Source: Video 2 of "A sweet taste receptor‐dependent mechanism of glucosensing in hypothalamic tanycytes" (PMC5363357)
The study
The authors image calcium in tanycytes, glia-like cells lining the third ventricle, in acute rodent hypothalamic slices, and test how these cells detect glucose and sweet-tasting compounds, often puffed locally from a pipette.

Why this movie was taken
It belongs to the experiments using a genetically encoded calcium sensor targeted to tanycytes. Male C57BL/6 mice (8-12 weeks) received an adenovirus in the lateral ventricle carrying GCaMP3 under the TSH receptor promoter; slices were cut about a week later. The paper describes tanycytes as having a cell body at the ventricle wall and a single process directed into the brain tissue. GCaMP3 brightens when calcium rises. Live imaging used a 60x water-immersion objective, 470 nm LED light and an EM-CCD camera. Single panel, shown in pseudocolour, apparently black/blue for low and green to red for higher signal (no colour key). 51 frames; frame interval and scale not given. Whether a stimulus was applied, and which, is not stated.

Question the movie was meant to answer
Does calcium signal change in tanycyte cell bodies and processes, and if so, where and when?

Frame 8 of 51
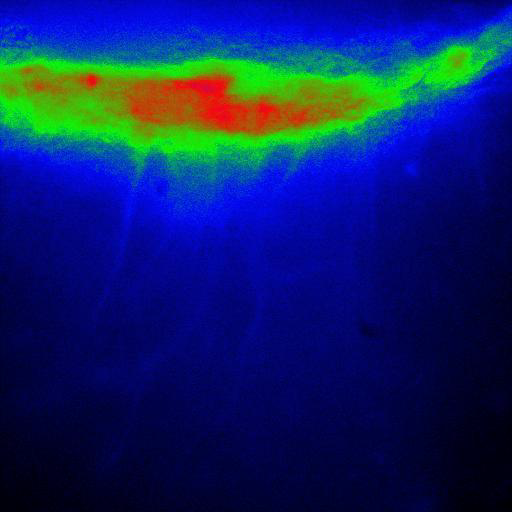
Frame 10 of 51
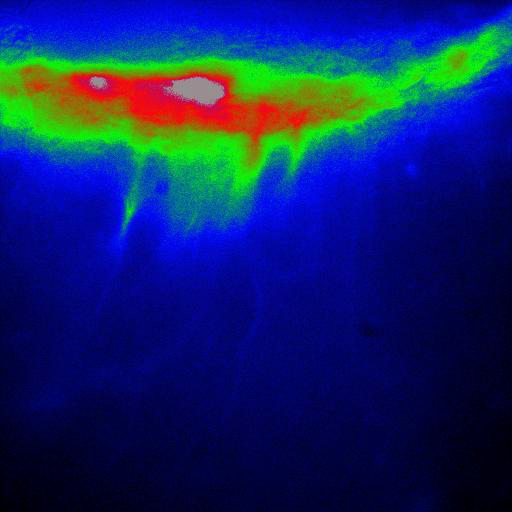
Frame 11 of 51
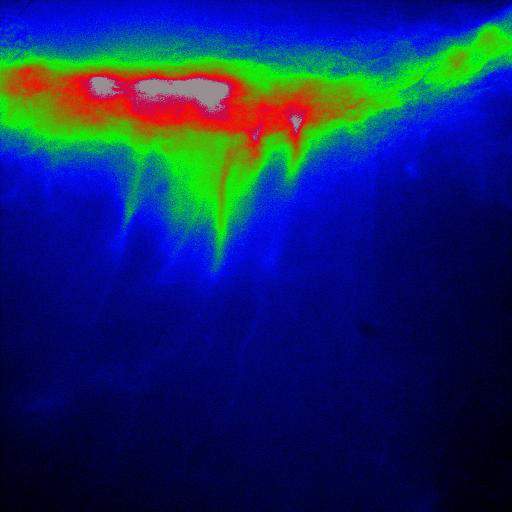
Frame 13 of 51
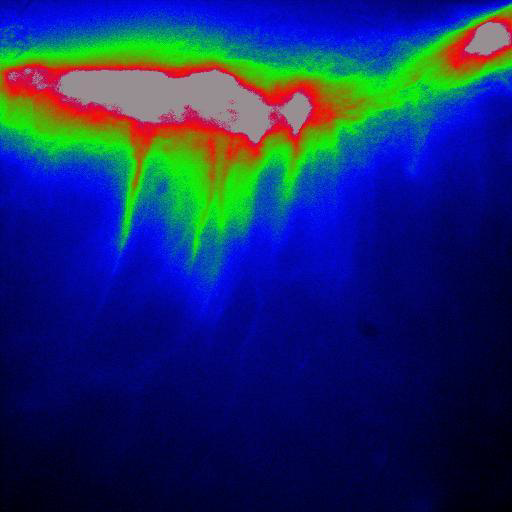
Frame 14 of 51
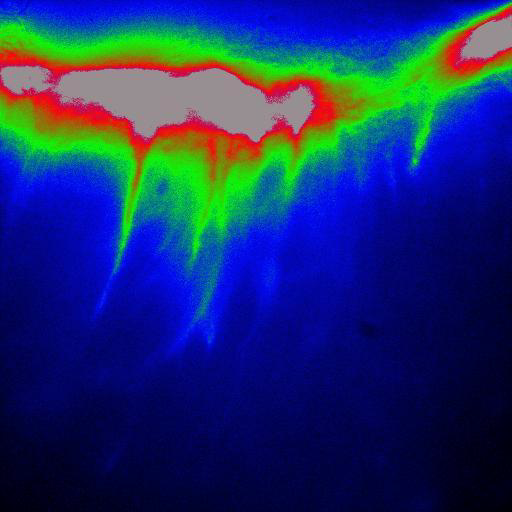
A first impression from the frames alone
A process rise that starts partway along the shaft and reaches the neck last. Seen: signal rises first well below the body in frames 9-10, while the stretch next to the layer hardly changes. The first segment eases in frame 11, the nearer stretch lights in frame 12, and the neck follows in frame 13 as the first segment rises again. Glare or passive diffusion from the body would make the neck brighten first. Inference: the process may have its own initiation site (local receptor or store hotspot) and can carry calcium toward the ventricle, the reverse of the usual picture of ventricle-to-brain sensing. Wall cells above were already active, so the neck may also be fed from the body.

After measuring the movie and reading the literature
Early mid-process calcium flash probably belongs to neighbour
A calcium flash does appear partway along the clearest tanycyte process before its neck lights up, but it slants across that process and so probably belongs to an overlapping fibre; one other process in the same slice does start mid-way and spread both ways, which fits a one-sentence statement in the paper.

The claim fails its main test first: the early flash does not line up with the process it was assigned to, and no available data can prove which cell owns it.

Tanycytes line the third ventricle and send one process into the hypothalamus. The usual picture is that calcium runs outward from the body. The first reader saw the clearest process brighten mid-shaft before its neck and suggested a local start moving toward the ventricle.

The order of brightening is real. Mid-shaft contrast rises from 1.9 to 24 between frames 8 and 10 (SD 0.65); the stretch nearer the layer waits until frame 12, and the neck until 13-14. Shifted control lines show no such rise.

But in frames 10-11 the flash slants across the shaft, and in frames 9-11 it lies 3-7 px to one side in its deeper half. In frame 13 the rise sits on the shaft. Synthetic on-shaft flashes placed in the real haze gave tilts of -0.02 and -0.07; tilted ones gave -0.21 and -0.24, against -0.23 measured. The off-shaft side leads in frames 9-12 and loses its lead when the shaft lights. The simplest reading is a second fibre crossing or touching this one; Figures 5 and 6 show how densely labelled processes pack. The clear process's own event then moves outward from frame 12, after the wall above has risen. Against this: no second fibre is resolved at rest, the upper flash overlaps the shaft, frame 9 is barely tilted, one alternative colour scale disturbs frame 13 at one point, and the neck's lag is unexplained unless hidden by the bright layer.

The companion movie s001 ends where this one begins. I counted 11 local deep events at 4 sites in it, leaving out two decaying at its start (single threshold). One of 11, on a different process, starts at y 323-335 in frames 80-82 and by frames 91-92 reaches y 285 and y 375-395, with no rise nearer the wall. It follows the resting fibre within about 2 px, but does not reach the layer. So two-way spread from mid-shaft is seen in one process, one slice; cause and generality are untested.

The paper already states that processes carry calcium in both directions, citing these movies, and plots no measurement of it. The nearest later work I opened quantifies outward travel after soma stimulation.

Verdict: real brightening, probably the wrong owner; the general phenomenon is stated in the source.

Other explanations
(1) Genuine mid-shaft start in the clear process, moving toward the ventricle: about 15%. For: order; overlap at y 190-220; another process in the slice starts mid-shaft (1 of 11 events). Against: tilt, offset, haze test; none on this process in 197 resting frames; the flash fades before the next stretch lights, so no continuous front is seen.
(2) Side branch or protrusion of the same cell: about 8%. For: fits the tilt and overlap; tanycyte protrusions are described (PMC7818493, abstract only). Against: none resolved.
(3) Drift, glare or colour-scale artefact: about 2%. For: one alternative colour scale gives a stray offset in frame 13. Against: flat control lines and raw channels.

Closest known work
Nearest: PMC5363357 (source, opened): states two-way process signals, citing these movies. What is left: only the measurements (one mid-shaft start with two-way spread, and a likely mis-assigned flash).
PMC7322081 (opened): soma stimulation drives a wave down the process, 2.4 um/s, n = 13; outward only.
PMC5681271 (opened): ATP release travels outward at 3.6 um/s; parenchymal arginine puffs gave no response, which argues against nutrient sensing by processes.
PMC8806189 (opened): Mueller glia lateral-process events independent of, and earlier than, stalk events; different cell type and compartment.
PMC8706707 (opened): zebrafish cerebellar radial glia, local and spreading events; direction within one process not given in passages read.
PMC3605593 (opened): review; tanycytes respond to ATP, histamine, acetylcholine.
PMC7818493 (not opened, abstract): protrusions along tanycyte processes.

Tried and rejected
Wall glare (control lines flat). Haze bias (synthetic test). Drift. Colour-scale distortion (one stray frame-13 value under one scale). Repeat on the same process at rest (none). Census in the main movie: 23 detections, but merged overlapping processes make start position unusable, so no direction count is given. Body-first proof: suggestive only, no single soma resolved. Not runnable: ownership by sparse label or depth section; speed in um/s (no scale or interval); receptor, store or stimulus tests.

